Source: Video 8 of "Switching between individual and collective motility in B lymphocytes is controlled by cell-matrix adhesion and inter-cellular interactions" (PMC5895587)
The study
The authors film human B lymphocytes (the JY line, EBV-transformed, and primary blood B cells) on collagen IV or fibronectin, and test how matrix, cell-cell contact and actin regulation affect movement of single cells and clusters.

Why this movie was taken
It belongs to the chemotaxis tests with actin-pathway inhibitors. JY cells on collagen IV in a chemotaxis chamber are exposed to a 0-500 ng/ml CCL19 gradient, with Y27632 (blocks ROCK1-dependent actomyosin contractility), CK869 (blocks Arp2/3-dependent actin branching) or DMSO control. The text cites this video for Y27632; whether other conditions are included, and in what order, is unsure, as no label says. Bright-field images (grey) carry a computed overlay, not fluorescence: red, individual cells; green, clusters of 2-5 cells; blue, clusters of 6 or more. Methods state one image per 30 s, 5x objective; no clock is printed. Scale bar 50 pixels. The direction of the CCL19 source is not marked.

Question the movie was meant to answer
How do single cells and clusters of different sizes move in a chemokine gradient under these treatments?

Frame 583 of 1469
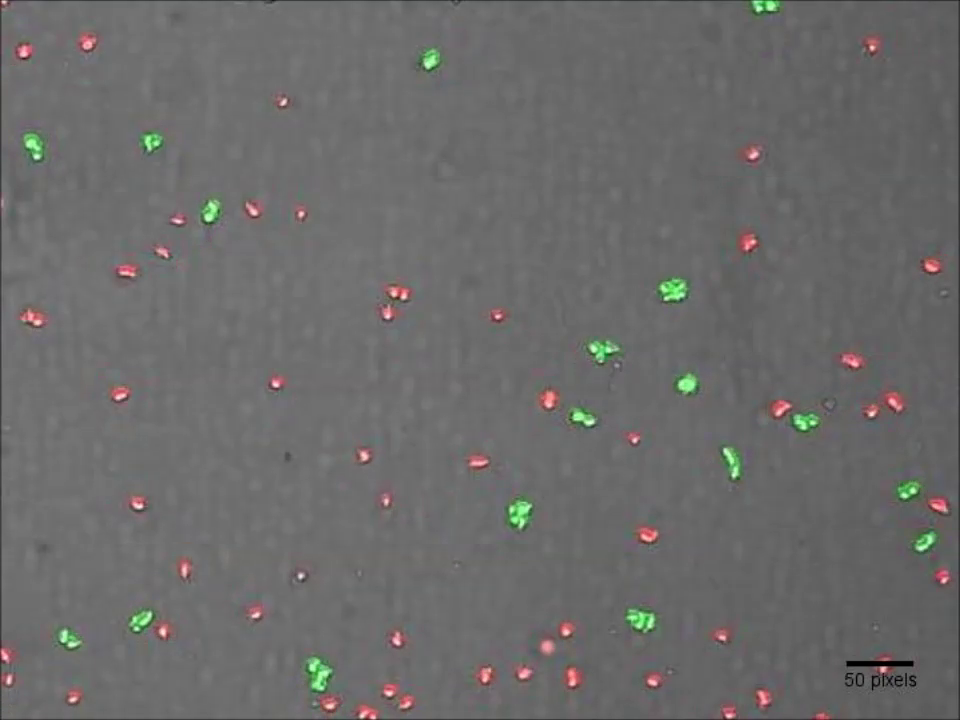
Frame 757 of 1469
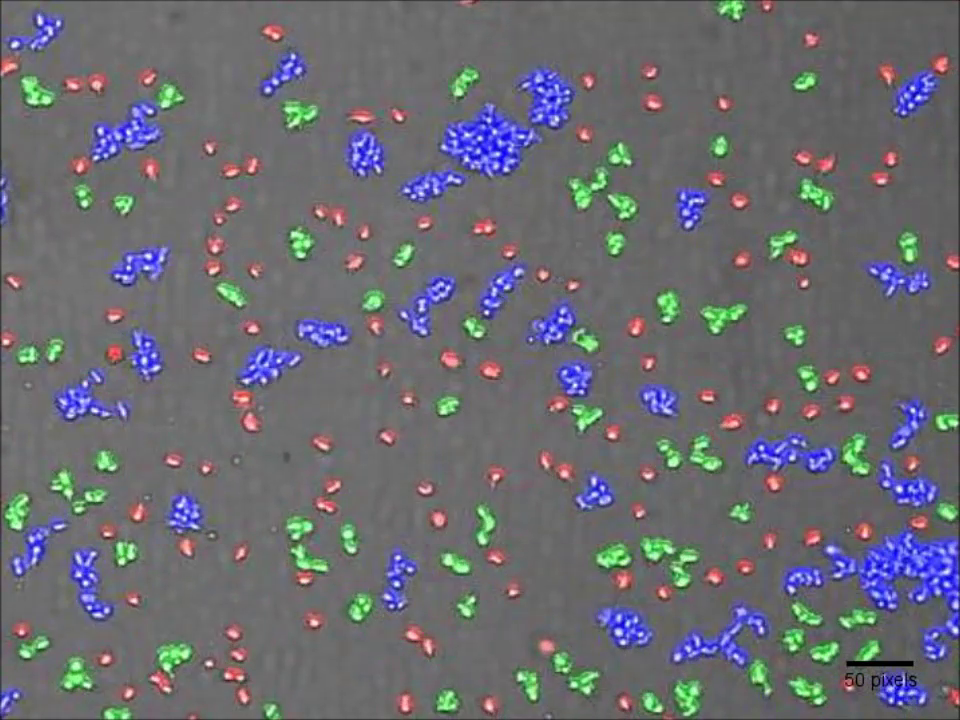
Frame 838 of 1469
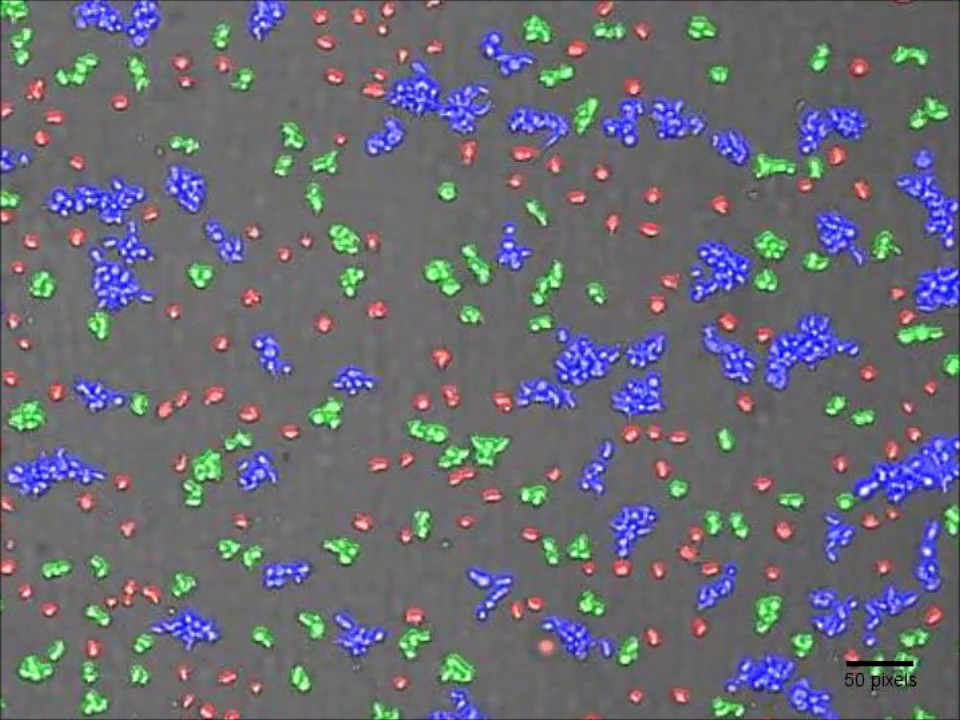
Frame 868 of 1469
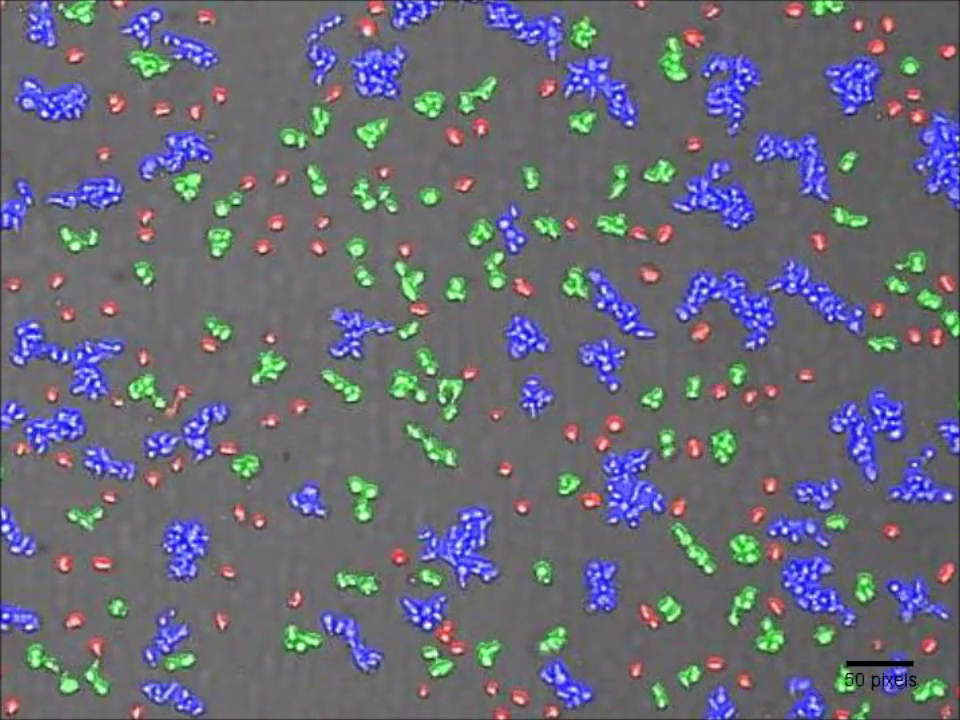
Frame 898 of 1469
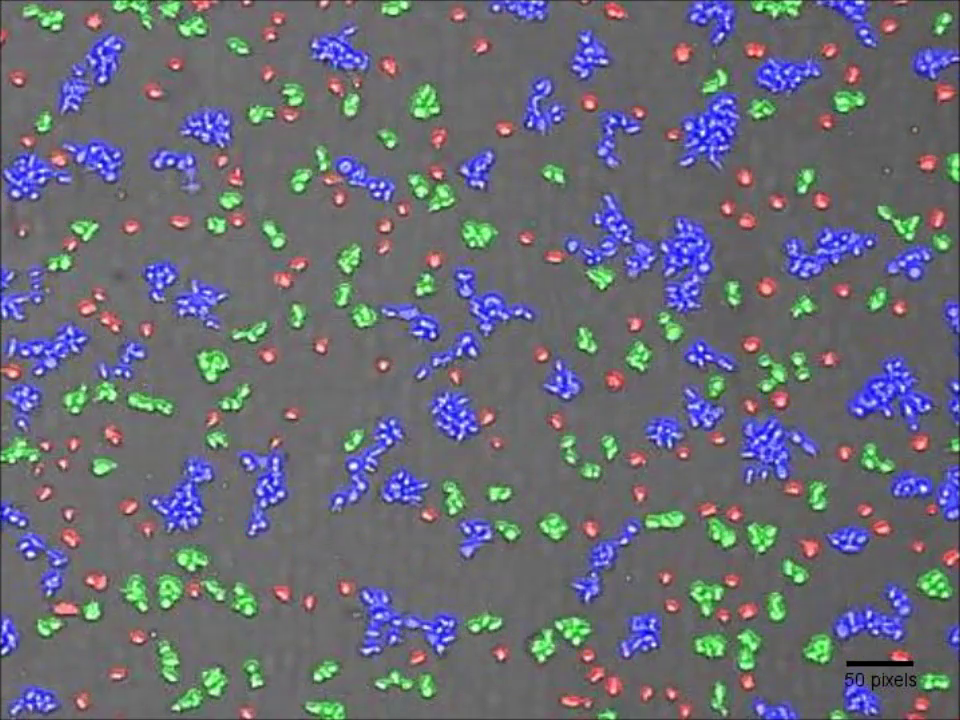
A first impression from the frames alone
Single B cells lose up-gradient drift under either inhibitor while many groups keep theirs. Untreated singles and groups all drift toward CCL19, groups about one and a half times as fast. With Y27632, groups keep their pace while singles drift about half as fast as untreated ones. With CK869, singles take steps nearly as long as untreated singles but their up- and down-gradient steps cancel, while at least two groups climb about eight and twelve of their diameters. Two drugs aimed at different actin functions (contraction and branching) thus seem to spare group guidance more than single-cell guidance. Possible causes are averaging of noisy steering through contacts, a larger CCL19 difference across a group, or mutual restraint of turning. These are class averages from one field per condition, and CK869 groups are few.

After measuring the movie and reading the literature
Drug halves single B cells' drift, spares groups
In this movie a contraction blocker roughly halves the drift of single B cells toward the attractant while cell groups keep most of theirs, which the paper already plots; the similar claim for an actin-branching blocker rests on too few groups to decide.

What cannot be shown comes first. The movie has one field per condition, no inhibitor chamber without CCL19, and no test of contact. Under CK869 the claim that groups keep their guidance better than singles was tested and not resolved: the difference in retained drift spans zero for small groups (52 track fragments) and large groups (11).

The Y27632 half is real. The title cards place CCL19 at the top and the segments in the order untreated, Y27632, CK869. After removing fixed debris, untreated singles climb 3.2 pixels per step, small groups 5.6, large groups 7.2; with Y27632 these become 1.8, 4.7 and 6.3. Singles keep 0.57 of their drift, small groups 0.84 and large groups 0.88, and the gap between groups and singles excludes zero. Of Y27632 track fragments of at least four steps, 331 of 556 singles end higher, against 156 of 173 large groups. A correlation that needs no tracking ranks singles below groups as well. Isolated objects do too, though there small groups lose about a third and untreated large groups do not outrun small ones. So groups are partly spared, not untouched.

With CK869 singles keep 0.36 of their drift. Their steps are 0.70 as long with all links and about 0.95 with unambiguous ones, so 'nearly as long' depends on the method. Their up and down steps cancel early only. Groups average 0.6 to 0.66 of untreated with very wide ranges. My first tracking missed the reader's long climbers because it broke when a group changed colour. Links that ignore colour find 6 of 34 group tracks climbing at least four diameters, up to eleven, and 26 of 34 ending higher; frames agree in kind.

Why groups are spared is untested. Averaging, a larger signal difference, leader cells or diffusion scaling all remain. The authors show that Y27632 increases attachment and lowers diffusion of singles but not of large clusters without gradient; here single steps hardly shorten under Y27632, so lost direction matters more in this field.

The paper already reports this. Text and Fig. 6F give the same Y27632 contrast from two pooled experiments, call CK869 harmful to singles and clusters alike, and mark CK869 singles versus clusters not significant. Fig. 4, S4, S5 and S6 add no contrary drift data. A published model treats the general principle.

Other movies cannot test the drugs. Video 7 shows the untreated collagen advantage, but the same measurement disagrees with the paper on fibronectin, so it is weak support. The result is ordinary and already in print; its CK869 half is undecided.

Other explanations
1. Averaging of noisy steering in groups: fits higher drift/step with size at similar step (0.13 to 0.41 under Y27632); untested against 2; 0.5 as contributor.
2. Larger CCL19 difference or exchanging leader cells across a group: compatible, untested; 0.3.
3. Diffusion-scaled guidance (Einstein relation, invoked by the authors for untreated cells): fits the no-gradient diffusion data; weakened by unchanged Y27632 single steps here; 0.25.
4. Entry or density bias: cells start in a central channel and enter from below. Drift persists in both halves and in isolated objects; 0.1 for the class contrast. Not fully removable with one field per condition.
5. Debris or dead cells as singles: 14 static sites, 23% of CK869 detections, removed; singles moving >3 px still drift only 1.11; 0.1.
6. Link errors in crowded singles: unambiguous and isolated links keep the contrast; 0.05 for Y27632, 0.2 for single long CK869 climbs.

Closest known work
PMC5895587 (source, opened): same experiment, same Y27632 contrast; nothing of that part is left as new. Differs: CK869 clusters reported impaired and not significantly above singles. PMC4930173 (opened in passages): model of clusters following a gradient when single cells do not, and says simple averaging is ruled out for lymphocytes because clusters can travel opposite to singles; no drugs. Its cited lymphocyte-cluster experiment was searched for and not found in PMC. PMC8033042 (opening of abstract only): T cells in a CCL19 gradient mainly change speed; no clusters.

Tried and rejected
First segmentation returned no output, rerun. Correlation rms unstable, not used. Linking restricted to one colour class missed the long CK869 climbers, corrected with class-free links. Video 7 drift measured but JY steps sit near random-link length, and its fibronectin result conflicts with the paper. Video 3 opened as a no-gradient control; it has no size overlay or inhibitors, so not measured. Ten CK869 large-group isolated tracks judged too few for a verdict.

